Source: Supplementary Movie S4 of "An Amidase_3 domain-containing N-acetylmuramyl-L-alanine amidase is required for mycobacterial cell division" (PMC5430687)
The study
The authors delete the gene for Ami1 (MSMEG_6281), a predicted peptidoglycan-remodelling amidase, in Mycobacterium smegmatis and use single-cell time-lapse microscopy, among other methods, to test what the enzyme does in growth and division.

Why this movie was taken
It is one of a set following DivIVA, a protein involved in cell elongation and cell shape, in wild type and mutant. This one shows the Δami1 mutant. Green is DivIVA tagged with the fluorescent protein rsEGFP. The paper does not say what the red is; it may be the transmitted-light image shown in red, with cells dark, but this is unsure. Single panel. Cells grow in a microfluidic device with flowing Middlebrook 7H9 medium, 100x objective. The printed clock (hours:minutes) runs from 00:00 to 22:30; 91 frames fit one image every 15 min. A green bar at lower right is probably the scale bar; its length is not stated for the movie.

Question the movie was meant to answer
Where is DivIVA in cells lacking Ami1 as they grow, and how do its position and the cells' shape change over time?

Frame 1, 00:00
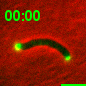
This is a single *Mycobacterium smegmatis* cell, a rod that in other work is known to lengthen by inserting new peptidoglycan near its poles rather than along its side walls. DivIVA (Wag31) organises that growth: it gathers on the strongly curved membrane at the cell tips and helps position the wall-synthesis machinery there. It also arrives late at the division septum, marking the sites that become the daughters' new poles. For daughters to part, hydrolases must cut the peptidoglycan joining them. Ami1, a predicted amidase that would cleave the bond between glycan strand and stem peptide, is missing here, so the movie tests whether separation, pole identity and rod shape survive without it.

At the start the cell still looks like an ordinary, unbranched rod of fairly even width, bent in a gentle arc. DivIVA-rsEGFP is concentrated at both tips, with a clearly larger focus at one. That is probably the old pole, which typically holds more DivIVA and grows faster, though the cell's history is not shown. Only weak, diffuse signal fills the body, slightly stronger near the middle, with no distinct septal band. The cell is therefore probably between divisions, with no visible ectopic growth site yet; growth itself cannot be judged from one frame.

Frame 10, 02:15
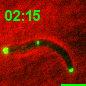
The cell elongates while DivIVA marks a probable future division site, so polar growth and assembly of the division site can both begin without Ami1. It lengthens by roughly 40%, and both DivIVA-capped tips move away from a third, internal focus, consistent with new wall being added near the poles. That focus is already visible at 00:15, stays at about the same place while its brightness fluctuates, and is at its strongest so far at 01:45. DivIVA is probably binding the curved membrane at a forming septum, which would prepare new poles for the daughters. An early ectopic growth site remains possible, but no side bulge or branch is visible, nor any clear constriction or separation.

The tip with the smaller DivIVA cap extends at least as far as the other, and the internal focus sits nearer the larger cap. This weakens my earlier guess that the larger cap marks the faster-growing old pole. The 02:15 image is noisier and its contrast has shifted, so small brightness changes there are unreliable.

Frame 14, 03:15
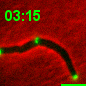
The cell keeps elongating without visibly dividing, while its internal DivIVA assembly becomes lopsided and may be starting an ectopic growth site. DivIVA enlarges there by 02:30, then lies increasingly toward the convex flank. By 03:15 it forms an elongated, two-lobed patch reaching from inside the body to its outer edge, where the flank looks slightly peaked. A regular septum should carry DivIVA more evenly across the cell's width, so this weakens my earlier preference for a normal division site. DivIVA may be recruiting wall-synthesis machinery to the side wall, the probable first step toward a branch. A tilted or stalled septum, whose new poles cannot separate normally without Ami1, remains possible; there is still no clear constriction or gap.

Both original poles remain DivIVA-capped and continue moving outward, so any new site is adding to polar growth rather than replacing it. The larger cap is leaving the field, so its apparent shrinkage is not loss of DivIVA.

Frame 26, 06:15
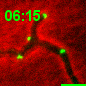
The lopsided DivIVA patch has made a true branch: the cell builds a third growing pole from its side wall. By 03:45 the patch has split, one part capping a short outgrowth and the other staying at its base. The cap then rides the tip outward for over two hours as the branch becomes a tube nearly as wide as the parent, so DivIVA is probably directing tip growth there. This settles my earlier doubt about branching, although the branch may have begun at a stalled septum.

DivIVA also assembles at a new site in each arm, faintly by 04:15–04:45 and strongly by 05:15. These may begin as division sites, but no clear gap opens. One shifts to the flank and looks two-lobed by 06:15, as the first did before branching; the focus at the branch base also moves to the edge. Both may be new ectopic poles, though the degraded 06:15 image makes small bulges uncertain. Without Ami1, unresolved septa could plausibly leave DivIVA free to redirect growth sideways.

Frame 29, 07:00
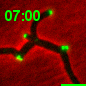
Ectopic poles are multiplying: the DivIVA focus left at the branch base now caps a short bud of its own, a fourth growing tip. It moves steadily away from the junction over these 45 minutes, more slowly than the first branch's tip, which keeps extending. The bud is clear only now that focus has recovered, so it may have started earlier, but this supports my suspicion of a new pole at 06:15.

DivIVA also spreads into a two-lobed patch on the flank of the second arm, matching the other arm's site. Both lie on the convex side of a bend, and the cell is folding there: the second arm, at about 150° just before this interval, stands near 110° by 07:00, and the other arm goes from about 135° to 120°. The wall also bulges slightly at each vertex. One explanation is a septum that has split on one side only, leaving two new poles side by side, each with its own DivIVA, while the other side stays joined. Without Ami1 that last cut might fail, but no septum or gap is visible. A faint new focus inside the junction is too weak to interpret.

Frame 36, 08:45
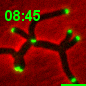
The cell turns one two-lobed DivIVA patch into a pair of side-by-side growing poles. On the second arm the lobes separate, and by 08:00–08:30 each caps its own tube, the two diverging from a shared base like a fork. This supports the idea of a half-split septum whose sister poles grow while still joined, although a DivIVA cluster that simply divided could also fork. The matching patch on the other arm drives a slower outgrowth, much wider than the parent and still topped by adjoining lobes. It may be two tubes that have not parted, or one widened tip.

The first branch and the bud keep extending behind their DivIVA caps. The faint junction focus was real: it strengthens into a short band across the first branch's base. Another focus builds up partway along the far arm, nearly stationary. Both are probably new division sites, but no clear constriction or gap opens, so growth without Ami1 continues to outrun separation.

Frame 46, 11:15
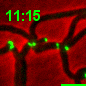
The cell repeats the same cycle across its network: DivIVA gathers along a tube, then seeds a side pole. The band at the first branch's base splits into two by 10:00; one half stays, while the other caps a new bud that lengthens through 11:15. The far arm's focus, which I took for a division site, instead becomes a two-lobed patch on a broad bulge by 10:30. This third such patch strengthens the link between unresolved septa and branching, although no septum is visible.

New foci appear around 10:00 on the other arm and either side of the fork. The first becomes a lobed patch on the convex flank, probably the next branch; one beside the fork resembles a short cross-band.

Existing tips keep growing: one fork tube meets the first branch and turns alongside it, its DivIVA still at the tip. Tip foci then vanish only by leaving the field. Beside the new bud, the second arm begins to swing: it turns by about 20° between 10:00 and 11:15, and its base pivots out of the junction as a blunt corner. Pivoting about a fixed point, just where the DivIVA band has split, fits a septum opening on one side while the other side holds as a hinge. The arm is still joined, and no cleft crosses it yet.

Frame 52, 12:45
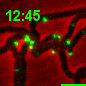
The cell partly opens its first junction while turning several DivIVA sites into new poles. The second arm keeps swinging, reaching about 30° from its 10:00 direction by 12:15, and its base becomes a rounded, blunt end that protrudes beyond the junction. From 12:00 a cleft opens between this end and the first arm and deepens through 12:30, while the upper side stays joined. This is the clearest sign yet of a one-sided septal opening with a persistent hinge, though it is a partial separation only, and pushing by the new bud could help drive it. The junction band breaks up, and one DivIVA focus moves to the mouth of the cleft; a faint one appears in the blunt end by 12:45.

The patch I predicted would branch does so. By 11:30 its lobes part: one rides the tip of a new tube that reaches the old junction by 12:45, while the other stays in the crotch at its base. At the fork, DivIVA likewise divides from 11:45, one focus capping a fresh bud and the other remaining near the branch point.

The short cross-band takes another route. Its ends separate to opposite flanks, as if one site were seeding an outgrowth on each side, so my one-sided split model does not explain every case. DivIVA also gathers on the uppermost tube from 11:45, and faintly in the fork arms and wide trunk by 12:45.

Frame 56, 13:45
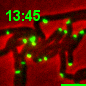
The cell keeps turning DivIVA sites into growing poles, and new sites again end up on the outside of bends. In the upper fork arm, a faint mid-tube focus strengthens and shifts to the convex flank by 13:30 as the arm folds from about 160° to 115°. A new focus does likewise on the narrow tube beside the elongating bud, where the fold is more gradual. In other work, wild-type M. smegmatis separates in about 10 ms by snapping into a V around a hinge (PMC4999543), far too fast to time at this frame interval. These folds may be the same kind of one-sided opening, with a hinge that persists without Ami1, although no septum is visible and crowding could also bend the tubes.

The cross-band's two DivIVA ends now move in opposite directions, supporting an outgrowth on each side; the upper one advances beside the older bud. The DivIVA I described as staying in the crotch advances into the gap, so it probably caps growth of its own. At the first junction, the focus at the mouth of the cleft moves steadily outward, probably capping a tip that fills the space, so I cannot tell whether the second arm's blunt end ever came fully free. DivIVA also forms a short band in each half of the wide trunk, supporting two unseparated tubes there.

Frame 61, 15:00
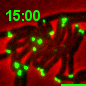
The cell packs new tubes side by side as DivIVA-capped poles grow into the remaining spaces and meet older arms. On the uppermost tube, DivIVA divides by 14:15: a weak focus stays near the bend while a strong one caps a bud advancing down into its inner angle. My outside-of-bend pattern therefore has an exception.

Three DivIVA foci converge below the uppermost tube by 14:45. The tip that grew out of the junction cleft meets the wide trunk near 14:30 and is deflected rather than stopped: it keeps its pace and continues down the trunk's side. The fork's bud likewise reaches the far arm by 15:00. The second arm's blunt end extends as adjacent tubes with slits between them, so several poles are now lengthening together where one arm left the junction.

In the trunk, the two short DivIVA bands become large, rounded foci, and DivIVA at the sharp lower kink becomes two-lobed, as at earlier branch sites. DivIVA also assembles on the left arm from 14:00; two faint central foci are too weak to interpret. Growth sites keep accumulating without clear separation; contact and overlap could hide gaps.

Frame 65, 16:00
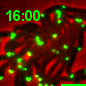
The network lays down its next generation of DivIVA sites almost together. The two faint central foci I set aside were real: by 15:30 five sites span adjacent tubes, and all are clearer by 16:00, most of them compact and mid-tube. Neighbouring tubes of similar age and length are probably reaching the same stage of their cycle, though whether they share cytoplasm is unknown. Another focus forms on the convex flank of the uppermost tube.

Older sites resolve into separate poles. The trunk's rounded foci split by 15:45 and spread apart, one reaching the outer edge. A small bright notch between the others at 16:00 may be a partial opening, but is not proof of separation. The lower kink's lobes also part.

The three foci that converged below the uppermost tube loosen again: two move outward together as that tube bows, while the third stays behind. In the middle of the mass, two other foci press together into one, and a third advances from them into the shrinking gap beside the trunk, probably capping a growing tip. Without Ami1, new poles keep arising faster than cells visibly separate.

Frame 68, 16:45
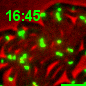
The network advances its synchronous mid-tube DivIVA sites while tubes crowd into the gaps left between them. Three of those sites broaden into short bars lying across their tubes by 16:45: a close pair fuses into one bar and two compact spots widen. DivIVA following the curved membrane of a forming septum would look like this, though the septa themselves are not visible. The large patch at the left kink becomes lobed, and the unequal pair below it evens out, so these older sites may be preparing paired poles.

In the trunk, DivIVA-marked edges close in until three foci form one cluster, and the bright notch I read as a possible partial opening disappears, so it was not lasting separation. The third focus below the uppermost tube likewise no longer moves away: it joins its neighbour while an upper focus splits off. DivIVA on that tube's convex flank fades, so not every site persists, unless it left focus. Growth elsewhere probably pushes the whole mass sideways; no clear gap shows division.

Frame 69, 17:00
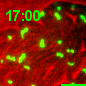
The network starts to resolve its mid-tube DivIVA sites into paired ends. One short cross-bar becomes two joined foci side by side across the tube, and another bows into a shallow arc with brighter ends. DivIVA is probably moving toward the tube's two flanks, as it did at the earlier cross-band before outgrowths formed on both sides; a DivIVA ring seen edge-on could look similar. The remaining bars barely change, so the sites are only roughly in step.

At the left kink, the lobed patch stretches into a curved, three-part band, suggesting its DivIVA is spreading along more than one new pole. The trunk's foci pack into one elongated patch, probably pressed together by surrounding growth. On the uppermost tube, the upper focus draws a little farther from its partners, supporting a separate pole there.

The whole field looks hazier, so the fading gaps between tubes cannot be taken as growth or fusion. No separation is visible.

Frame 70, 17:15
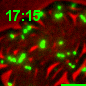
The network carries its mid-tube DivIVA sites further toward paired poles. The two joined foci separate across their tube, and the outer one now sits where a slit between tubes ends, so it has probably reached the flank, where earlier sites began outgrowths. Its partner is dimmer, through either unequal sharing of DivIVA or lying at another depth. The shallow arc resolves into two unequal foci, and the neighbouring bar and the one nearest the left kink look two-lobed. That favours DivIVA dividing over a ring that only looked paired edge-on, though sharper focus also helps resolve them.

At the left kink, the three-part band becomes three distinct foci, supporting separate poles there. The lower pair on the uppermost tube swings round without parting, perhaps turned by growth beneath it. The trunk's cluster stays compact.

Slits between tubes reappear, so their fading was haze rather than fusion. They run mostly alongside tubes; none clearly cuts across one, so separation remains unproven.

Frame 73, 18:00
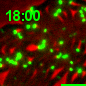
The network starts another generation of DivIVA sites while the previous one resolves into separate poles. A few new foci appear by 17:30, and about ten dot the tubes by 18:00, some still faint. This comes about two and a half hours after the last wave began, close to the spacing of the earlier groups, so site assembly probably still follows a cell cycle without Ami1.

Among older sites, the shallow arc's two foci draw apart, as does the pair below the left kink. Of the three foci at the kink itself, two part while the third elongates and becomes double. The outer focus at the slit's end moves farther from its dim partner, which now abuts the neighbouring bar, so the two probably belong to different poles. One compact mid-tube focus barely changes, so timing is not uniform.

Beside the large central cluster, a narrow slit steadily widens into a lens ending at DivIVA, while the cluster becomes lobed. Diverging poles may be opening one side of a joined septum, but bending tubes could do the same; complete separation remains unproven.

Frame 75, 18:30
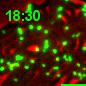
The network strengthens its newest generation of DivIVA sites while older clusters break into separate poles. Most faint foci noted at 18:00 brighten steadily over these 30 minutes, including a pair in the upper right tubes, so they were real assembly sites, and another faint one appears nearby. A compact mid-tube focus broadens into a two-lobed bar, probably repeating the path toward paired poles.

The central cluster splits by 18:15: one focus moves to the lens-shaped gap and by 18:30 sits inside its end, while the others stay behind. The gap no longer widens, and cell material appears to lie between the separated foci. DivIVA is therefore probably capping a tip growing into the space, which weakens my reading of a septum opening there, although overlap could hide a cut.

Elsewhere, one focus leaves its partner and closes on a neighbouring two-lobed bar, and a large lower focus appears to become three. Without Ami1, poles still multiply without demonstrable separation.

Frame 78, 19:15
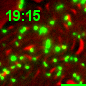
The network keeps turning its DivIVA sites into separate poles, and some of those poles fill the spaces between tubes. The focus in the lens-shaped gap moves steadily inward as the gap shrinks, while neighbours mostly shift little or differently. That strengthens my reading of a growing tip there over an opening septum. Right of the central cluster, another DivIVA-marked edge advances until the small gap ahead of it is gone.

The large patch on the lower left divides unequally by 19:00, and its two foci move apart. In the lower right cluster, one lobed focus splits into a dim and a bright partner. DivIVA sharing between sister poles is thus probably uneven, though depth could contribute.

Newer sites mature too: faint foci brighten, and a mid-tube spot elongates. Along the upper arc, two foci meet and form one large cluster, so crowding can also bring DivIVA sites together. A slit on the right widens into a crescent, but it runs alongside tubes, suggesting bending rather than division.

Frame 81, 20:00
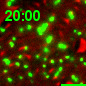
The network starts a few more DivIVA sites as the previous round splits into separate poles. In the lower left tubes, one new focus is clear at 19:30 and bright by 20:00, while fainter ones strengthen nearby. These sites appear singly rather than as a group, so they do not make a clear new wave; neighbouring tubes may be falling out of step, or crowding may hide a shared rhythm.

The mid-tube spot that had elongated divides by 19:30 and its halves separate. The double focus on the upper left parts into a dim and a bright partner, and the large rounded focus at left becomes lobed.

Crowding works the other way: along the upper arc and right of the centre, neighbouring foci press into elongated masses, so a large patch need not be one growth site. The tip in the lens-shaped gap slows, then mostly drifts outward with its neighbours, probably as the mass expands.

The crescent on the right opens into a broad wedge, which strengthens the case for tubes bowing or being forced apart; partial separation is possible, but no cut across a tube is visible.

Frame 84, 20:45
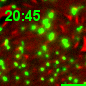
The network breaks several crowded DivIVA assemblies into separate sites, most likely as sister poles grow apart. Below the centre, a long DivIVA band loosens at 20:15 and becomes four foci by 20:30, while the lobed focus at lower right parts cleanly in two. The large mass on the upper arc opens into a separate focus and a touching pair, confirming that it held several growth sites in contact. Right of centre, the elongated patch turns and becomes two-lobed.

Other sites converge: two pairs, at left and upper right, join end to end, and a dim focus leaves its partner and merges with a neighbour. Contact alone therefore cannot identify sister poles.

DivIVA assembly continues, with several faint foci strengthening. Thin DivIVA streaks also become clear beside two established foci, perhaps protein spreading along a newly exposed pole or septum edge. The wedge moves outward as the mass expands, and new slits run alongside tubes, so division remains unproven.

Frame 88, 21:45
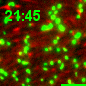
The network spends this hour mainly splitting existing DivIVA assemblies and starts few new sites, so no fresh group of assembly sites marks it. On the upper arc, the large top focus grows a tail, splits by 21:30 and becomes about four foci by 21:45, while the touching pair below it parts cleanly. The two-lobed patch right of centre also separates. Each large patch therefore probably held DivIVA for several poles, though sharper focus at 21:45 may exaggerate the count.

The streak on the left thickens and then breaks into a chain of foci. This fits DivIVA spreading along a pole or septum edge before gathering at separate tips, although lobes coming into focus could look similar. A lower-left focus likewise becomes three.

Contact remains misleading: the end-to-end pair at upper right parts by 21:15, while two neighbours beside the arc press into one bar. Some slits between tubes close as the mass expands, and without Ami1 no cut across a tube is visible.

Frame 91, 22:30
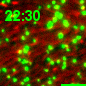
The network ends the movie still multiplying and rearranging its poles. The three lower-left foci move steadily apart, each now sitting alone, and a lower-right pair separates as one member moves outward, consistent with tubes lengthening between them. Right of the arc, the large focus divides by 22:00; one part moves outward and the other stays beside its neighbour. On the left, one focus leaves the chain.

Crowding again acts the other way: the pressed bar beside the arc is two foci again by 22:00, while two arc foci and the unequal pair beneath them merge into larger masses, where overlap or true fusion could look alike.

Only a few faint foci appear. Since the group near 17:45 new sites have come singly, so the earlier spacing of about two and a half to three hours has faded or is hidden by crowding. Over 22.5 hours without Ami1, DivIVA goes from two tips to more than fifty sites in view, and one rod becomes a branched, crowded mass, though some late tubes may have grown in from outside the field. Polar growth persists, but resolving septa into separate cells probably lags or often stays incomplete: the partial cleft at the first junction is the clearest opening seen.

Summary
*M. smegmatis* is known from other work to elongate at its poles, where DivIVA (Wag31) helps organise wall synthesis (PMC9878328); hydrolases then cut the septal wall, and daughters snap apart, often into a V (PMC4999543). Without Ami1, the cell begins as an unbranched rod with DivIVA at both tips (00:00). It lengthens while an internal DivIVA focus, visible from 00:15, strengthens, but that site shifts to the flank, splits and caps a side branch (03:15–06:15). The cycle then repeats: DivIVA gathers within a tube, the tube often folds there, and the site becomes two-lobed and seeds one or two new poles, as in the fork and the broad outgrowth by 08:45. From 10:00 to 12:30 the second arm pivots about 30° out of the first junction and a cleft opens on one side, while the other side stays joined. From about 13:45 tubes meet, kink and pack side by side. By 22:30 more than fifty DivIVA sites dot a crowded mass. Septa that open late or on one side only, leaving DivIVA to direct growth sideways, would explain this. Other work reports multiseptated, branching chains in *M. smegmatis* lacking this enzyme (PMC7064781), but no septum is visible here.

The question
The movie answers this largely for position and partly for cause. DivIVA first sits at the two tips, then at internal sites, flanks, branch bases and new tips, while the rod becomes a branched network. The 00:00 and 08:45 frames show this best, with 02:15–06:15 supplying the first branch step by step and 10:00–12:30 the partial opening. In the companion wild-type movie the first cell folds sharply between two frames, DivIVA then gathers at the vertex, and the descendants grow as short rods with no obvious side branches before crowding. A second mutant DivIVA movie also branches, and an unlabelled mutant movie shows some branched cells eventually coming apart, so separation is probably delayed or incomplete rather than abolished. After about 16:00, overlap and drift obscure which focus belongs to which tube. There is no septum, membrane or cytoplasm marker, and without the complemented strain these movies alone cannot assign the changes to Ami1.

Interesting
1. Two-lobed DivIVA patches repeatedly precede paired or side poles, often where a tube is folding (the fork by 08:45; another site at 10:30–12:45). New poles may emerge from septa that open on one side. I am fairly confident of the sequence, less of the cause. Time-lapse with a membrane dye, FtsZ and fluorescent D-amino acids would test it.

2. Several sites shift to the convex side of bends, though a bud at 14:15 grows into an inner angle. In the second mutant movie a focus already sits on the convex flank of a curved tube nearly two hours before it grows out, so outgrowth need not come first. Curvature could recruit DivIVA, or a hidden septum could produce both. My confidence is low to moderate. Imaging cells confined in curved microchannels would show which comes first.

3. New DivIVA sites appear in loose groups (near 04:30, 07:00, 10:00, 12:30, 15:15 and 17:45), about two and a half to three hours apart, then singly. Wild-type *M. smegmatis* in other work divides about every 3.6 hours (PMC6978421), so a cell-cycle clock may persist, perhaps shared through continuous cytoplasm, until tubes fall out of step or crowding hides it. My confidence is moderate to low, since early groups are only one to three sites. Tracking replisomes with DivIVA would test the rhythm; photobleaching a cytoplasmic protein would test continuity.

